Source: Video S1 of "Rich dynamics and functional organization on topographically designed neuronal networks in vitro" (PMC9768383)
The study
The authors grow primary cortical neurons from embryonic rats on 6 mm discs of PDMS (a silicone) that are either flat or moulded with a relief about 70 µm high, shaped as parallel tracks or as squares. They record spontaneous activity by calcium imaging over about two weeks and test how surface shape affects activity and network organization.

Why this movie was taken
It is a zoomed-in view of a small region of a 'tracks' culture at day in vitro 14, with no stimulation. The tracks design has bands 300 µm wide, 300 µm apart. Neurons express the calcium sensor GCaMP6s, delivered by virus (grey scale, brighter when calcium rises); glia are present but not labelled. Single panel, widefield fluorescence. The printed clock runs from 30 to 120 s, about 0.6 s per frame. Scale bar 50 µm. The paper does not say what the dark vertical lines in this view are.

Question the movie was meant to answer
What does spontaneous calcium activity look like in neurons on the tracks, and how are their cell bodies and processes arranged relative to the relief?

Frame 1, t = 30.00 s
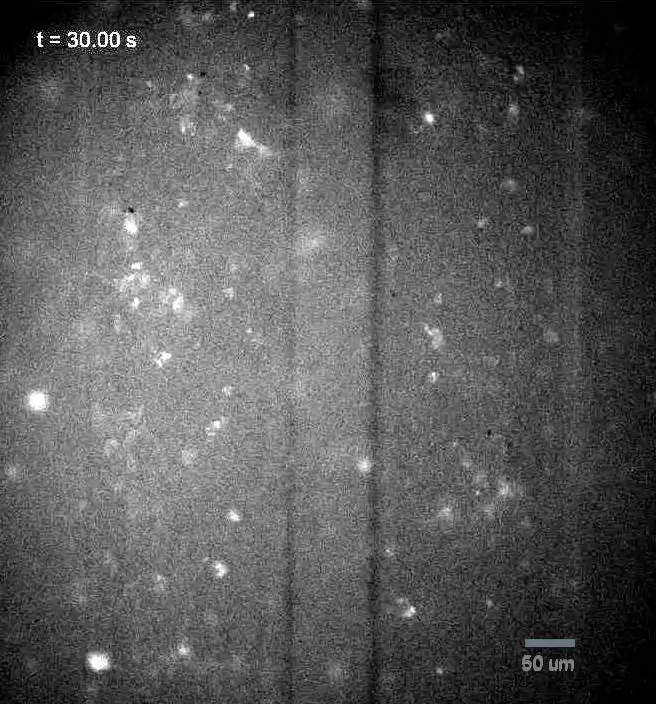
This is a two-week-old network of rat cortical neurons, with unlabelled glia, on silicone moulded into tracks. By this age, dissociated cortical neurons have usually formed excitatory and inhibitory synapses and fire spontaneously, often in network-wide bursts. Spikes open voltage-gated calcium channels, and synaptic input adds calcium through NMDA receptors. GCaMP6s reports the rise but decays over a second or more, so it shows bursts better than single spikes. With no stimulus, any activity here comes from the cells themselves, and the question is whether it is shared across the relief.

The brightest neuron-shaped cells are one with a short tapering process, near the left of two dark lines, and one beside a small dark speck. They could hold raised calcium, but one frame cannot say whether it is rising, falling or steady. A few dozen other cell bodies or small clumps stand out from a diffuse haze, and almost no neurites can be traced, as expected when GCaMP6s is dim at rest. The brightest round bodies could be active, strongly expressing or calcium-overloaded dying cells.

Labelled cells lie on both sides of the dark lines, which are about 85 µm apart, with few sharp cells between them. That spacing does not match the 300 µm bands, but in the same study's squares culture similar dark rims outline the moulded blocks and the cells inside them are blurred, so these lines are probably relief edges too. Blurred cells probably lie at other heights.

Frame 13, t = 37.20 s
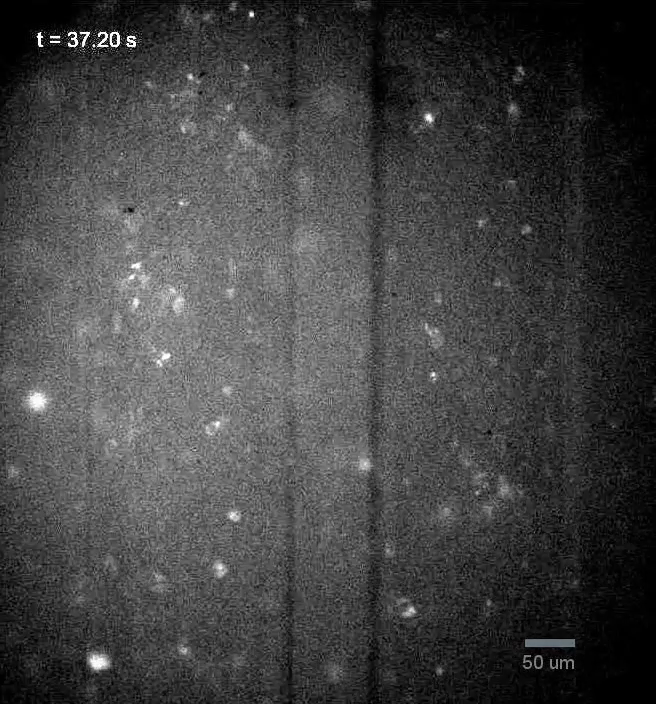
The neurons are coming down from a calcium event that began before the clip. The tapering neuron and the one beside the dark speck lose most of their extra GCaMP6s signal within about 3 s, then stay dim. A few others fade with them: one blurred cell between the lines, some cells of the left strip, and the multipolar neuron and two or three other somata right of the lines. The brightest round bodies and many small angular clumps do not change against their surroundings.

The diffuse haze also dims by about 33 s, but so does everything else by a similar amount, including the unresponsive round bodies, and the whole field flashes brighter for one frame at 34.8 s. GCaMP6s cannot switch that fast everywhere, so this haze change is probably background light or display and not calcium. The neurons named above fade beyond it.

Pumps and exchangers are probably clearing calcium after firing stopped, with the sensor's slow release stretching the decay. Fading on both sides of the lines fits a shared burst, but its onset was not recorded. The steady bodies did not take part detectably; some may be unhealthy cells or autofluorescent debris.

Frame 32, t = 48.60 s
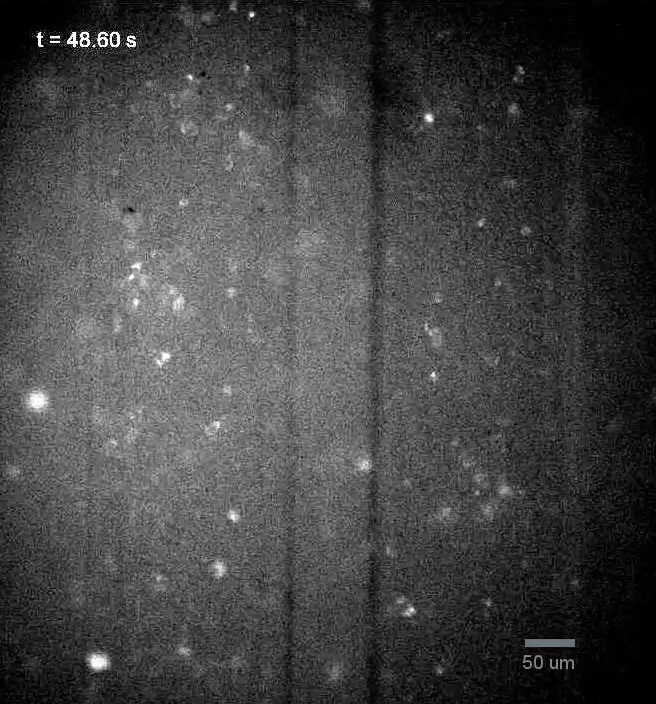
The network fires a second, small calcium event and then falls quiet again. Between 38.4 and 39.0 s, GCaMP6s jumps in the neuron beside the dark speck, in a cell at the lower side of the cluster below it, in a blurred cell between the lines and in another at the left-hand line. A few left-strip cells and one faint neurite brighten weakly. The tapering neuron does not respond, and no cell beyond the right-hand line rises above noise. Most of the signal is gone by about 43 s, with no comparable event by 48.6 s.

The re-brightening shows that these neurons are alive and excitable. Their rise within one 0.6 s frame, now with its onset caught, supports synaptic recruitment between the left strip and the band between the lines. It does not reach the right strip, so membership varies between events. Sampling is too coarse to show which cell led. Recurrent glutamatergic excitation probably recruits the cells, with potassium currents, inhibition and synaptic depression ending the event; none of this is measured here. The brightest round bodies again stay steady, so they still show no sign of participating.

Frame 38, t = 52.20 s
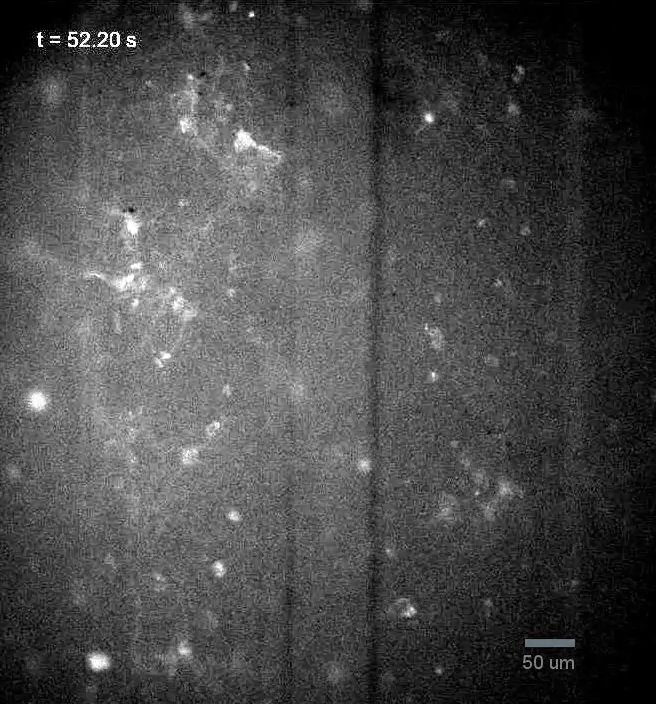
The network stays quiet until 51.6 s, then fires a third event. Within one 0.6 s frame, GCaMP6s jumps in the neuron with the tapering process, the one beside the dark speck, several cells of the cluster below it, and scattered cells farther down the same side. Cells this far apart rising together suggests fast synaptic recruitment rather than a slow glial or diffusing signal, though firing order within the frame is unresolved.

Calcium now also fills processes, probably dendrites carrying spikes and synaptic input, so neurites that were too dim at rest become visible. The clearest ones run obliquely for tens of micrometres, not parallel to the dark lines.

Beyond the right-hand line, the lower group brightens only slightly and most other cells stay unchanged, so the burst is strongly one-sided at its onset. The tapering cell, not noted in the second event, joins this one, so membership probably varies between bursts. The brightest round bodies remain steady.

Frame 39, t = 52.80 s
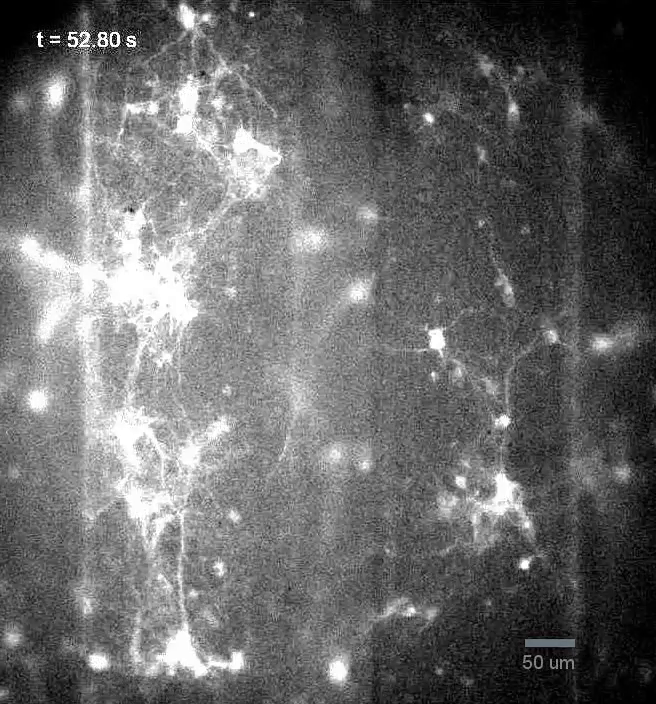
The third event becomes a network-wide burst within one 0.6 s frame. GCaMP6s saturates in the clusters left of the dark lines and rises in blurred cells between the lines and in the lower group, a multipolar neuron and other cells beyond them. The left strip therefore led briefly, with the right side following within about a frame, though so far more weakly. Recurrent excitation probably spread through synapses. The brightest round bodies gain no more than the glow around them, so the rise belongs to the neurons.

Calcium now fills dendrites and probably some axons, revealing arbors that were too dim at rest. Several long processes link clusters roughly parallel to the lines, while others run obliquely.

Sharp cells occupy two strips, each about 200 µm wide, while those between and outside are blurred. This suggests two surface heights, with the lines at relief edges. Narrow bands also light up along the strips' edges. They may contain neurites following the contour, as described for cultures on such patterned silicone (PMC12339894), although light scattered at the step could add to them. At the left strip's outer edge, a process appears to continue from sharp to blurred, possibly crossing the step.

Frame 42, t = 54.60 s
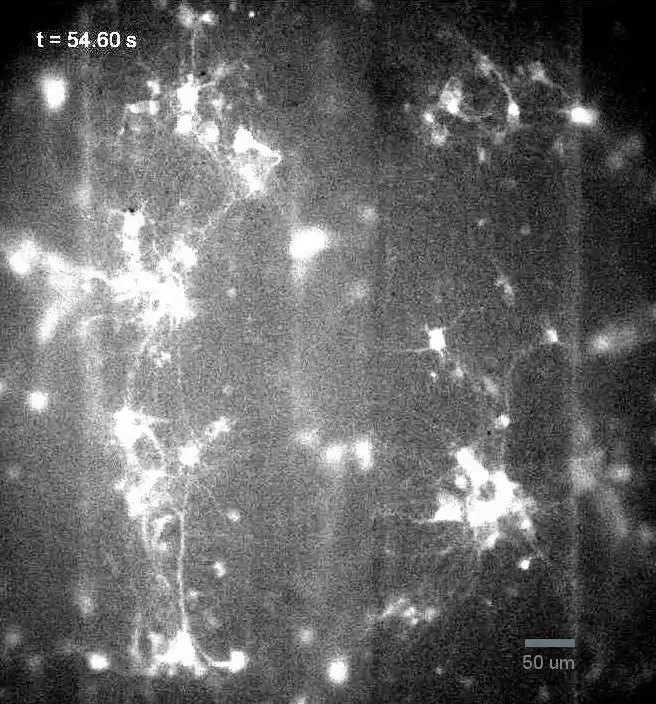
The burst finishes recruiting the right-hand network while the left side begins to recover. By 53.4 s the lower right group reaches GCaMP6s saturation, a group at the top of the same strip joins with its processes, and blurred cells between the lines and beyond the strip's outer edge brighten. The right side is thus later, not lastingly weaker.

Full recruitment trails the left-hand onset by about 1.2 s over roughly 200–450 µm. Axonal conduction would take only milliseconds, bursts in the study's flat cultures cross the whole 6 mm disc in 0.2–0.3 s, and coupled clusters of rat cortical neurons show average delays up to about 200 ms (PMC4841573). The lag therefore probably reflects excitation building slowly in weakly linked groups, although calcium, sensor kinetics and coarse sampling also smear the timing.

The left arbors peak near 53.4 s, and their fine processes dim by 54.6 s while many cell bodies stay bright. Thin neurites probably clear calcium faster because they have more membrane per volume, though saturation may hide early somatic decline. The lower right group remains bright, and one blurred cell between the lines, brightest at 52.8 s, has already faded, so recovery is staggered too.

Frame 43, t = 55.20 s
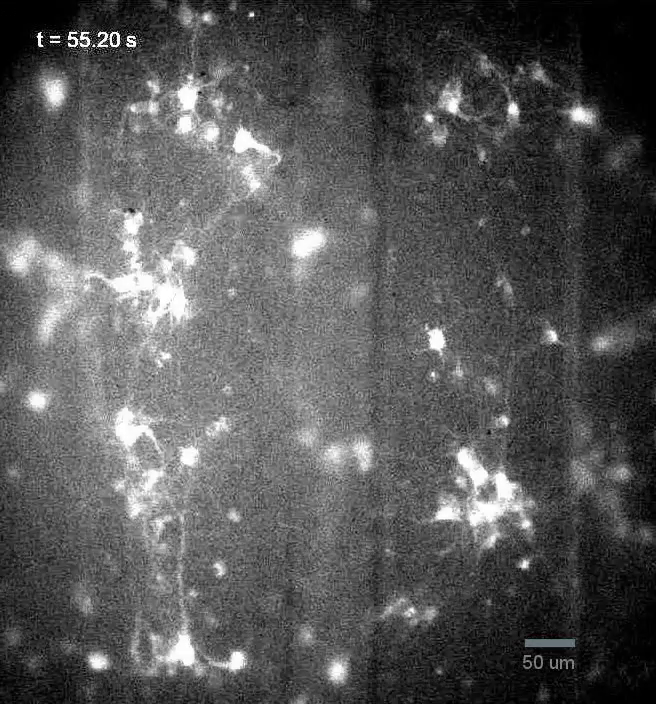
The burst is ending unevenly. GCaMP6s falls in neurites, in the lower right group, in blurred cells beyond the left strip and in a few left somata, while many somata of the left clusters, including the tapering neuron, still hold near saturation. The glow around them drops sharply within this one 0.6 s frame, so merged masses separate into individual cell bodies. Part of that drop is a dimming of the whole field, and part is probably fine neurites emptying.

Firing has probably fallen sharply in the cells that fade, leaving calcium extrusion and sensor unbinding to set the decay. The right side, which recruited late, dims no later than the left, though saturation could hide when either decline began.

Fine processes keep leading the recovery: the multipolar neuron on the right loses its visible neurites while its soma stays bright. Recovery also differs between neighbours, since the tapering neuron stays saturated while the cells just below it fade, perhaps from more spikes, more sensor or slower clearance.

As the glow fades, the process at the left strip's outer edge shows a sharp, curved stretch that blurs out there, so crossing the step remains possible but unproven.

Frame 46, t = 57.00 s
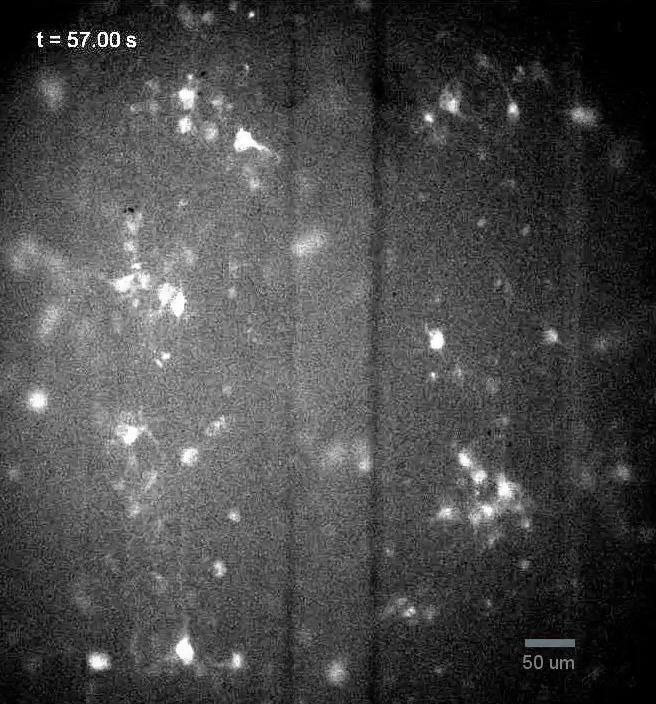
The network keeps recovering with no second volley: GCaMP6s falls steadily in both strips and in the blurred cells between and beyond them. Such a smooth, shared decline suggests that synchronized firing has stopped and calcium clearance plus the sensor's slow unbinding now set the pace, although sparse spikes could go undetected.

Most neurites drop back below visibility. The long process above the bottom-left neuron and the one at the left strip's outer edge fade almost completely, while their cell bodies remain bright. The lower right group now resolves into separate somata, showing that its merged glow came from many tightly packed active neurons and their processes.

Recovery remains uneven. The cell beside the dark speck is already dim, but two neighbours in the cluster below it and the tapering neuron are still very bright. Heavier firing, more sensor or slower calcium extrusion could each explain this. The tapering neuron's fade at the start of the clip was joined partway down, from a lower level, so it cannot be compared directly with this one.

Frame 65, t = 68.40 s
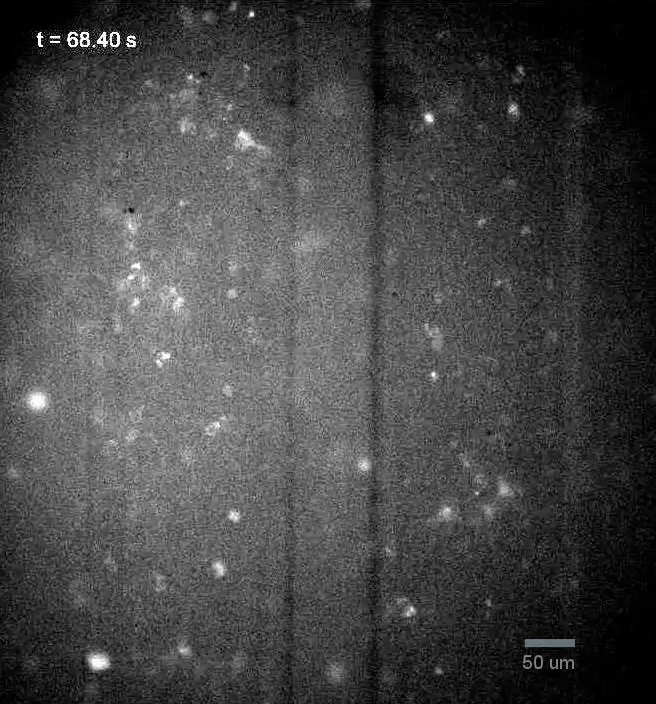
The network largely recovers from the big burst by about 62 s, with the tapering neuron still above rest, then fires a fourth, smaller event. It begins at 63.0 s in the tapering neuron, a blurred cell beyond the left strip and a few others, and spreads by 63.6–64.2 s to the speck neuron, the outer cluster cell, the top and bottom clusters of the left strip and blurred cells between the lines. On the right, one neuron of the lower group responds strongly and several cells weakly. Fading dominates by 68.4 s.

About half of the left-strip sites join, but only about a quarter of the right-hand ones, and the pair that stayed bright longest after the burst barely responds. Adaptation currents or synaptic depression after the large burst could limit recruitment. The speck neuron, dim at 57 s, now saturates, so its response does not simply scale with event size. The last two gaps between onsets are about 13 and 11 s, suggesting a slow recovery cycle.

The outer cluster cell's process again runs across the track direction and blurs outward, which strengthens the case for crossing the step. The responding lower right neuron sends a process to the right-hand line, where a fainter one appears to turn and run along the edge.

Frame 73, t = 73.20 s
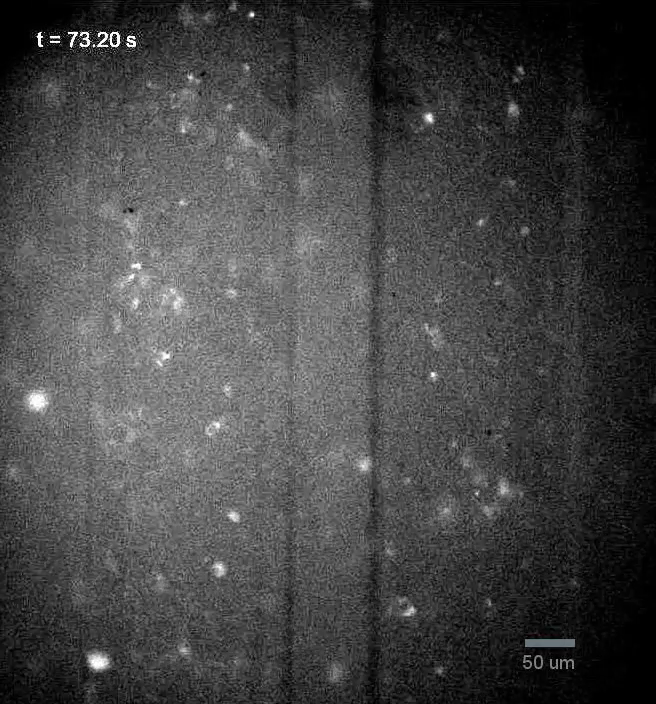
The network stays silent and finishes recovering from the fourth event. GCaMP6s fades gradually in the tapering neuron, from bright at 68.4 s to barely above the haze at 73.2 s, and in the lower right group's responding neuron. The cell beside the dark speck, already dim, loses its remaining glow. No cell brightens convincingly beyond frame-to-frame noise.

The tapering neuron takes about 10 s to return to rest, with a half-decay of more than 5 s after its peak, against less than 4 s in the speck neuron, which reached a similar brightness. It may have taken on a larger calcium load than clipping lets us see, kept firing sparsely, or cleared calcium slowly.

Some 10 s have passed since the fourth onset, still within the earlier 11–13 s spacing, so synaptic and excitability recovery may be under way. A cell just beyond the right-hand line now shows a ring around a dim centre, probably cytosolic GCaMP6s excluded from the nucleus. The small angular clumps remain steady, consistent with autofluorescent material.

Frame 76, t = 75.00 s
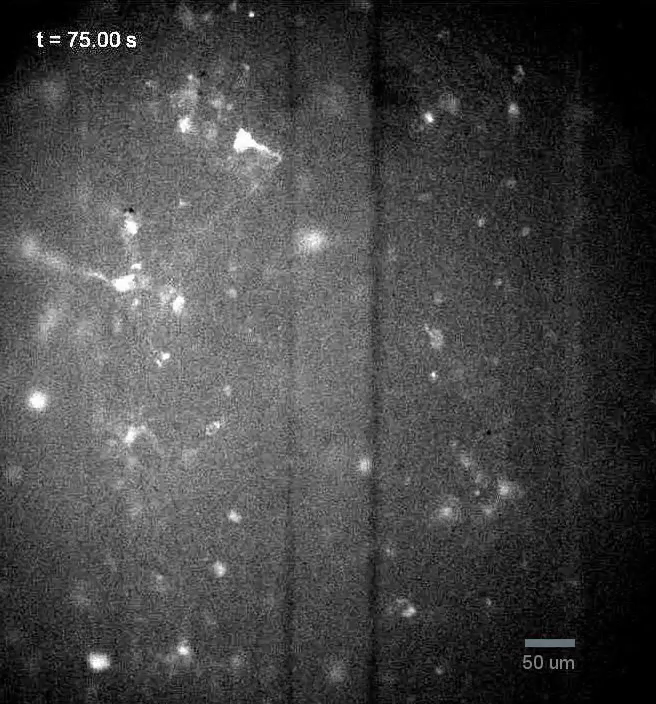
The network fires a fifth event between 73.2 and 73.8 s, about as large as the fourth in the left strip but far smaller than the saturating third. On the left, GCaMP6s jumps in the tapering neuron, the speck neuron, the cluster below it, a multipolar neuron farther down, the top and bottom clusters and blurred cells beyond the outer edge. On the right, a multipolar neuron, an upper cell and the lower group respond only weakly. A blurred cell between the lines brightens further by 74.4 s. The last three gaps between onsets are about 13, 11 and 11 s, while event size varies, so recovery probably permits firing without ensuring full recruitment.

Fine neurites light up at 73.8 s and mostly fade by 75.0 s, while somata stay bright, again fitting faster clearance in thin processes. The tapering neuron's thick process bends sharply just short of the left line, and a thin one runs obliquely back into the strip toward a process of the speck neuron. It may have turned at the relief edge. The outer cluster cell's process instead continues outward into blur, further supporting a crossing there. The blurred cell between the lines sends a process to the right-hand line that seems to turn along it.

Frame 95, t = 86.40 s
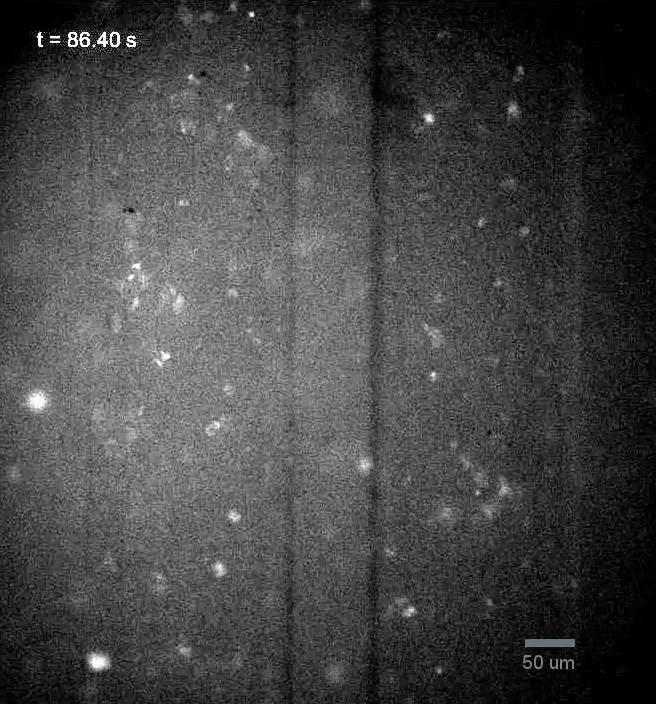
The network recovers from the fifth event and stays silent: no shared rise follows in either strip by 86.4 s. At least 12.6 s have passed since that onset, longer than the previous gap of about 11 s, so the rhythm is loose. One blurred cell beyond the left strip's outer edge brightens almost alone from 78.6 s, peaks at 79.2 s and fades within about 3 s, probably isolated spiking.

GCaMP6s falls first in the neurites and blurred cells. The outer cluster cell's process and the blurred cell between the lines are nearly gone by 78.6 s, and the cell's soma fades too, exposing small angular clumps that never change. The tapering neuron is still bright at 76.8 s and approaches baseline only around 82 s. Its half-decay is close to 5 s, against about 2 s in the speck neuron and 2–3 s in the outer cluster and left multipolar cells, which suggests a heavy calcium load, extra spikes or slow clearance.

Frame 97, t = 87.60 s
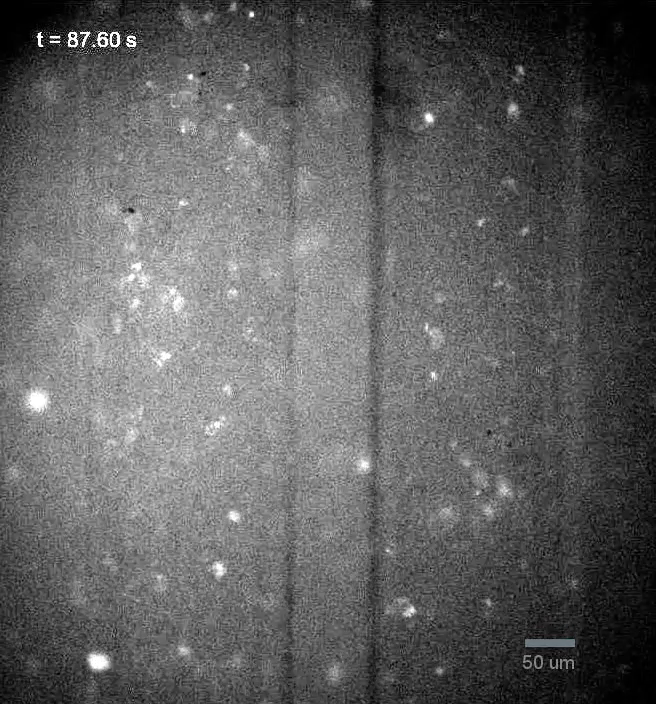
The network is still silent about 14 s after the fifth onset. The whole field brightens between 86.4 and 87.6 s, but the neurons do not stand out from it: the tapering and speck neurons, the central cluster, the lower right group and nearly all blurred cells rise no more than the space around them, and no neurite lights up. Round bodies and angular clumps that never respond to network events shift with the field too.

In every earlier event with a recorded onset, GCaMP6s rose first in particular somata and processes, well above their surroundings. A near-uniform step that ignores which cells are excitable is therefore more simply explained by extra background light or a display change than by calcium. Weak input in out-of-focus neurites too fine to resolve cannot be ruled out, but nothing here indicates it.

The silence is now longer than the gaps of 11–13 s before it, so the network has not fired even though earlier intervals would have allowed it.

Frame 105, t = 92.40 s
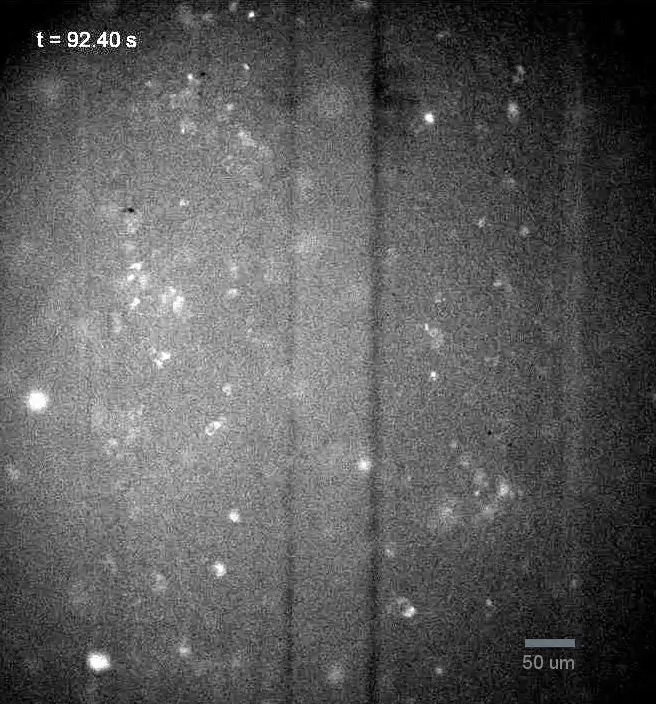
The network remains silent: no soma jumps and no neurite lights up through 92.4 s. The tapering neuron, the cell beside the dark speck, the lower right group and the blurred cells between the lines all stay near their resting GCaMP6s level relative to their surroundings. The field as a whole stays brighter than before 86.4 s, equally around cells and in the bodies that never respond, so this says nothing about calcium.

At least 18.6 s have now passed since the fifth onset, the longest silence between events so far. Earlier gaps were about 11–13 s, so recovery of synapses and excitability alone probably does not set the timing. Bursts may also need a chance coincidence of spontaneous spikes or transmitter release to ignite recurrent excitation, which would make the intervals irregular. The bright round bodies and angular clumps remain steady against the haze, as before.

